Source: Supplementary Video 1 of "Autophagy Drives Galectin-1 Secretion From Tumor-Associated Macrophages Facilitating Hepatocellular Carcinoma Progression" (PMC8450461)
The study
The authors ask how galectin-1 (Gal-1), a lectin without a secretion signal sequence, leaves macrophages exposed to hepatoma culture medium, and whether autophagy plays a part.

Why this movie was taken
To view Gal-1 trafficking live near the plasma membrane. Mouse embryonic fibroblasts (MEFs), here wild type, were transfected with GFP-tagged Gal-1 (green) and filmed by time-lapse TIRF microscopy, which selectively shows labelled material close to the plasma membrane. The comparison is with MEFs lacking the autophagy gene Atg5, in a separate movie. Single panel. White arrowheads are drawn on the frames; their meaning is not stated for the movie. No clock or scale bar is visible in the frames supplied; the frame interval is not given in the text. No drug or conditioned-medium treatment is mentioned for these cells.

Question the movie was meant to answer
How does the GFP-Gal-1 signal near the plasma membrane behave over time in a cell with Atg5?

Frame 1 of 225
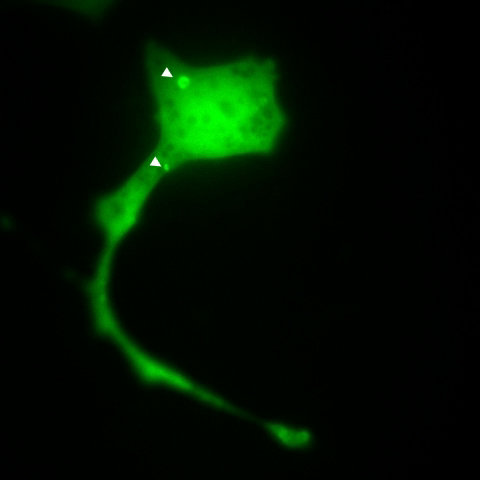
This fibroblast makes galectin-1 on free cytosolic ribosomes, and because the lectin has no signal sequence, it cannot enter the ER-Golgi route that most secreted proteins take. Yet galectins act outside cells, binding β-galactoside sugars, so Gal-1 must cross a membrane some other way. One candidate is secretory autophagy, in which Atg5, as part of the Atg12-Atg5-Atg16L1 complex, helps attach LC3 to membranes that could carry cargo to the surface. This wild-type cell has that machinery, and the movie asks whether GFP-Gal-1 gathers in carriers near the plasma membrane and what becomes of them.

At the start, most GFP-Gal-1 is a soluble cytosolic pool, filling the cell body and the long, thin process to its swollen tip; so much diffuse signal suggests that the illumination reaches somewhat beyond the membrane. Rounded dark areas are probably vacuoles or other organelles that exclude the protein. Against this pool, Gal-1 is concentrated at two arrowed sites: a large round body with a brighter rim in the cell body, and a small spot where the process begins. The rim suggests Gal-1 on or just inside a vesicle's membrane. These could be autophagy-related carriers, but also damaged endolysosomes, which galectins coat in other cells, or, for the spot, an aggregate. One frame cannot show movement or release.

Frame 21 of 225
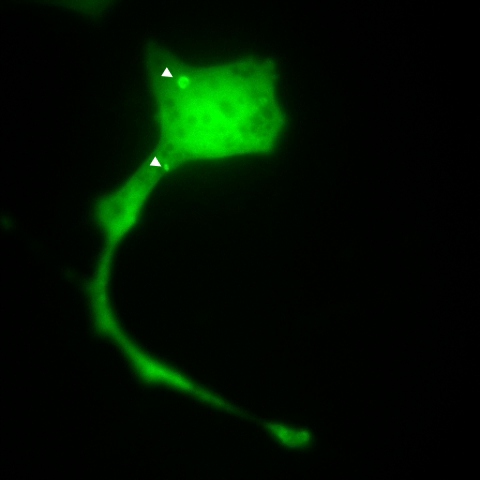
The fibroblast shows no new behaviour here, because these frames repeat a single exposure: both Gal-1-rich bodies, the dark organelles and the cell outline are unchanged down to fine detail. A live cell could hardly be that still, since small vesicles jitter and soluble GFP-Gal-1 flickers as it diffuses. The sameness therefore does not show that the small spot is docked or tethered, that the large body is slow, or that the cell is quiet, and it cannot exclude a brief release event either.

The rim on the large body likewise remains one observation rather than a repeated one. It still fits Gal-1 held at a vesicle's boundary, but it does not separate an autophagy-related carrier from a galectin-coated damaged endolysosome. Movement or loss of Gal-1 can be judged only once a new exposure appears.

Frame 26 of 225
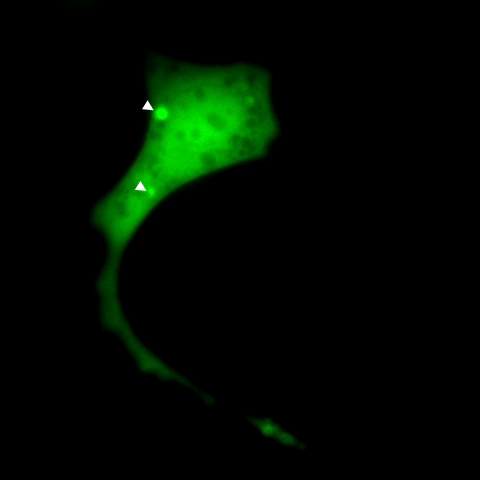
The fibroblast has remodelled by this second exposure. Its cell body, with the organelles inside, has shifted toward the process, whose base has broadened, while the bulge beyond it and the far tip are nearly where they were. The far process looks thinner and its link to the tip is no longer visible. The link may have stretched too thin or left the illuminated layer, but the faintest signal is now cut to black across the field, so a thin thread could vanish without breaking. The same cut-off explains much of the apparent dimming, so it does not show Gal-1 loss.

Both Gal-1-rich bodies persist but have moved. The small spot has advanced with the broadening base, probably carried largely by bulk flow. The large body has travelled roughly twice as far as the central dark organelles and now lies at the cell edge, suggesting local flow or active transport. Its rim has given way to solid, brighter signal, from Gal-1 filling, closer approach to the membrane, or simply focus or saturation. Release is not visible.

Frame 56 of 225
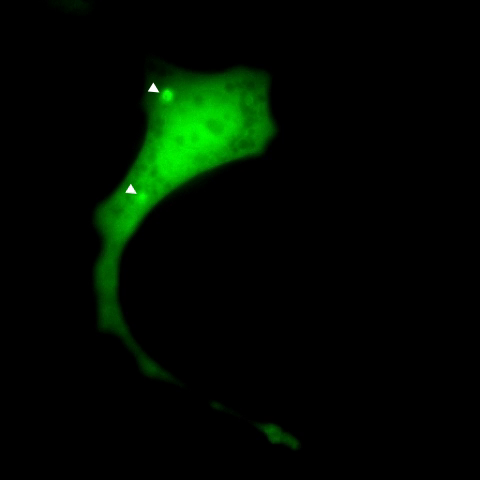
The large Gal-1-rich body has moved independently of the cytoplasm around it. It travelled toward the thin, dim corner of the cell body while the central dark organelles shifted slightly the opposite way, toward the process. Bulk flow of the whole cell cannot explain that, so local flow or cytoskeletal transport is more likely. The body has also left the side edge without releasing its Gal-1. It looks smaller, and its bright rim surrounds a darker, off-centre interior again, so the solid signal earlier was probably focus or saturation rather than lasting filling. Gal-1 therefore still appears concentrated at a vesicle boundary.

The small spot persists and moved further toward the process, partly with local cytoplasm. On the opposite side of the cell body, an unmarked spot has given way to a faint ring, possibly another Gal-1-lined vesicle.

The middle of the process has widened while its far part is drawn into a bead and a fine thread leading to the tip. The gap remains, so a break is still possible.

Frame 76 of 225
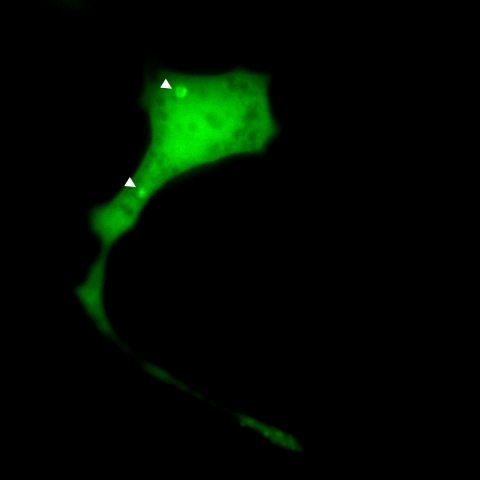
The fibroblast's process is redistributing its cytoplasm into swellings separated by narrow stretches: a bulge at its base, a tight neck, an angular swelling beyond, then a spindle on the thread. Cortical contraction or membrane tension probably squeezes cytoplasm between sites still held by adhesions, as the pointed corner suggests. A faint thread now crosses the former gap to the longer tip, so the break I kept open is unlikely; the link was probably too thin, too faint to display or out of the illuminated layer.

Both Gal-1-rich bodies survive this remodelling. The large one has turned from its path toward the dim corner and moved inward into thicker cytoplasm, in a different direction from the central organelles and farther. Heading away from the thin margin does not suggest docking for release. Its Gal-1 is now lopsided, a bright crescent on one side and a paler remainder, and its signal above the surrounding cytosol is lower by about a third; partial loss and a tilt or change of depth would look alike. The small spot has barely moved, although the process narrowed around it, leaving it nearer the edge. The faint ring on the opposite side is no longer distinct; a focus change could explain this as well as Gal-1 loss.

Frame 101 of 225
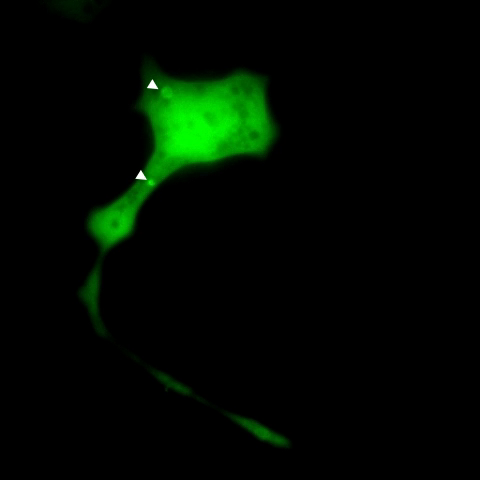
The large Gal-1-rich body has dimmed again, its signal above the surrounding cytosol falling by roughly another third, a change compatible with Gal-1 leaving a carrier. It appears as a pale, faintly rimmed disc of similar size and has reversed course back toward the thin corner, while the central organelles barely moved. General bleaching is unlikely because the central cytoplasm is brighter. Yet the vesicle has not collapsed, and no cloud of Gal-1 spreads from it. Partial release or leakage into cytosol is possible, but so is movement away from the membrane or out of focus.

The small spot remains bright, looks sharper and has reversed toward the cell body while the process bulge stayed nearly in place. Its stretch of process has narrowed, so cytoplasm drawn into the cell body may have carried it, or a motor may have. Farther out, the spindle has shifted toward the tip and the tip has pulled back slightly, so material is not simply draining one way.

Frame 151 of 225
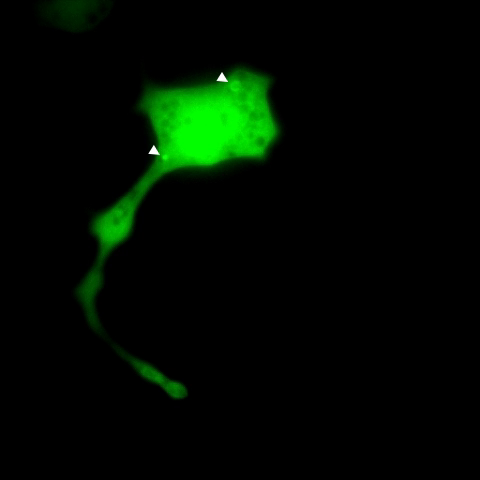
The fibroblast's vesicles and process change in two successive exposures. In the first, a large ringed Gal-1 body lies at the opposite shoulder of the cell body and none remains at the thin corner, while the far process still reaches its old tip. If it is the same vesicle, it moved about half the width of the cell body, roughly eight times as far as the central organelles shifted that way, so motor transport is likelier than local flow. Alternatively, one vesicle left the illuminated layer and another entered it. The ring stands out above its surroundings about as much as the earlier pale disc did. That similarity fits one vesicle, and it gives no clear sign that the Gal-1 signal lost before has returned.

In the second exposure the trailing process has retracted at its far end by nearly a cell-body width, probably because an adhesion gave way, drawing the two outer swellings together while the bulge nearer the cell body stayed nearly in place. Returning cytoplasm may contribute to the brighter cell centre, as may rounding that thickens it.

The small spot keeps moving inward through both exposures, reaching the process-cell body junction, so it is not simply carried with the whole process. It ends less conspicuous only because brighter cytosol surrounds it; no release is visible.

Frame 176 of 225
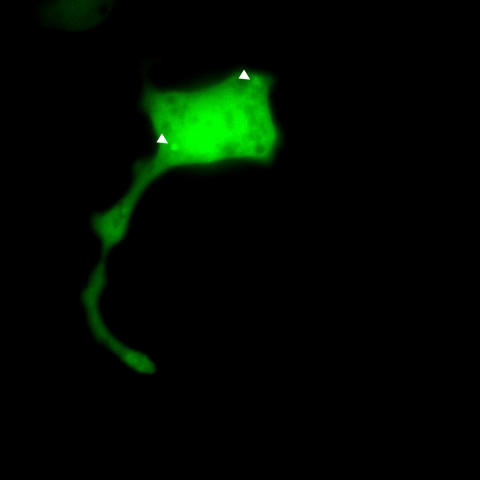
The two Gal-1-rich bodies now part ways. The large one has moved outward to the corner of its shoulder, next to the cell edge, while dark organelles elsewhere shifted less. It looks like a faint patch and its rim is no longer resolved, but much of the fading comes from its surroundings: the cytosol in this thin margin is about a third dimmer, and the body's signal above it is nearly unchanged. A carrier has therefore come close to the edge without measurable loss of Gal-1; the blurred rim more likely reflects depth or focus than secretion.

The small spot has moved inward, away from the process junction and into the cell body, and remains distinct against brighter cytosol. Inward travel fits dynein-driven transport, or cytoplasm flowing in from the process, rather than delivery to the edge.

The process tip has retracted further and its outer swellings have merged into a smoother strand, while the inner bulge holds nearly still, probably anchored by adhesions. A small protrusion has formed near the process base.

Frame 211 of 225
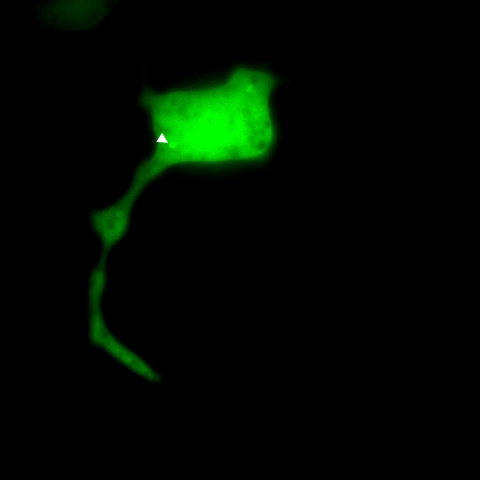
The large Gal-1-rich body is no longer recognisable as a ringed vesicle, and its arrowhead is gone, perhaps because the authors no longer recognise it or judge it released. Yet a compact Gal-1 spot remains in the same shoulder, deeper in the cell and about twice as far from the edge, with roughly half the signal above cytosol that the body had before. The margin beyond it has advanced only slightly, keeping a blunt lobe. If this is the same body, it shrank or changed depth and kept some Gal-1 while moving away from the edge; if it is another, the original vanished between time points. No outward puff appears, so secretion, leakage into cytosol and loss of focus all remain possible.

The small spot keeps its Gal-1 and has stopped moving inward, holding almost the same place, so its transport is intermittent rather than steadily dynein-driven.

The fibroblast is also redistributing tension: the outer process straightens into two segments meeting at a sharp bend, probably an adhesion, and its tip re-extends slightly to a point. The protrusion at the process base has flattened, and the opposite lower corner of the cell body has rounded.

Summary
Galectin-1 lacks a signal sequence, so this fibroblast must export it outside the ER-Golgi route, possibly through Atg5-dependent carriers. Most GFP-Gal-1 stays in a cytosolic pool, while two marked bodies concentrate it: a large one, often ringed, and a small spot near the process base. The movie contains only nine exposures, each held for 25 frames, so stillness within a hold says nothing and everything between exposures is unseen. The interval is unknown, so only frame numbers can be given.

The large body reached the cell edge at frame 26, moved toward the dim corner at frame 51, turned inward at frame 76 and was a pale disc near that corner at frame 101. A ringed body lay at the opposite shoulder at frame 126, neared the edge at frame 176 and had no recognisable ring or arrowhead at frame 201, where a compact spot remained. The small spot went toward the process, then from frame 101 back into the cell body, and kept its Gal-1. Meanwhile the process beaded, and its far end retracted at frame 151 and further at frame 176.

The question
Near the membrane, GFP-Gal-1 in this Atg5-containing cell forms a few discrete bodies that recur from exposure to exposure and move both toward and away from the edge, against a large diffuse pool. The movie answers the question partly. It shows mobility clearly. The large body's signal above cytosol fell over frames 76 and 101, then hardly changed through frame 176 even beside the edge, and about halved by frame 201 as the remaining spot lay deeper in the cell. That is compatible with secretion but shows no fusion flash or outward puff, and leakage or a change of depth would look similar. In the Atg5-/- movie, also nine exposures, a marked body persists throughout; its signal falls by almost half and then recovers, so dimming alone is not evidence of release. That body also moves less from one exposure to the next, but one cell of each kind and no scale cannot establish dependence on Atg5. Nothing here identifies the bodies as autophagic. Direct crossing of the plasma membrane has also been proposed for Gal-1 [PMC6565930] and would leave no visible carrier.

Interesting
The large body often has a Gal-1 rim, suggesting binding at a vesicle boundary. It could be an autophagy-related carrier or a damaged endolysosome whose exposed sugars bind galectin. I am fairly sure of the rim, not of its cause. LC3, LAMP1 and galectin-3 co-imaging, plus a sugar-binding mutant, would test this.

The large body's identity is unproven across frames 101 to 126, when it would have moved about half the cell body's width unseen. The late ring stands out about as much as the pale disc, which favours one vesicle. An unmarked spot on that side, at frames 1 to 51, was only about a quarter as strong and was lost at frame 76, so it is a weaker candidate. I am moderately confident it is one vesicle; faster imaging with photoconvertible Gal-1 would settle it.

The small spot reverses direction while the process bulge holds nearly still, suggesting motor transport or local flow. I am confident of the reversal, not the mechanism. Tracking it with labelled microtubules and inert beads, then inhibiting dynein, would separate them.

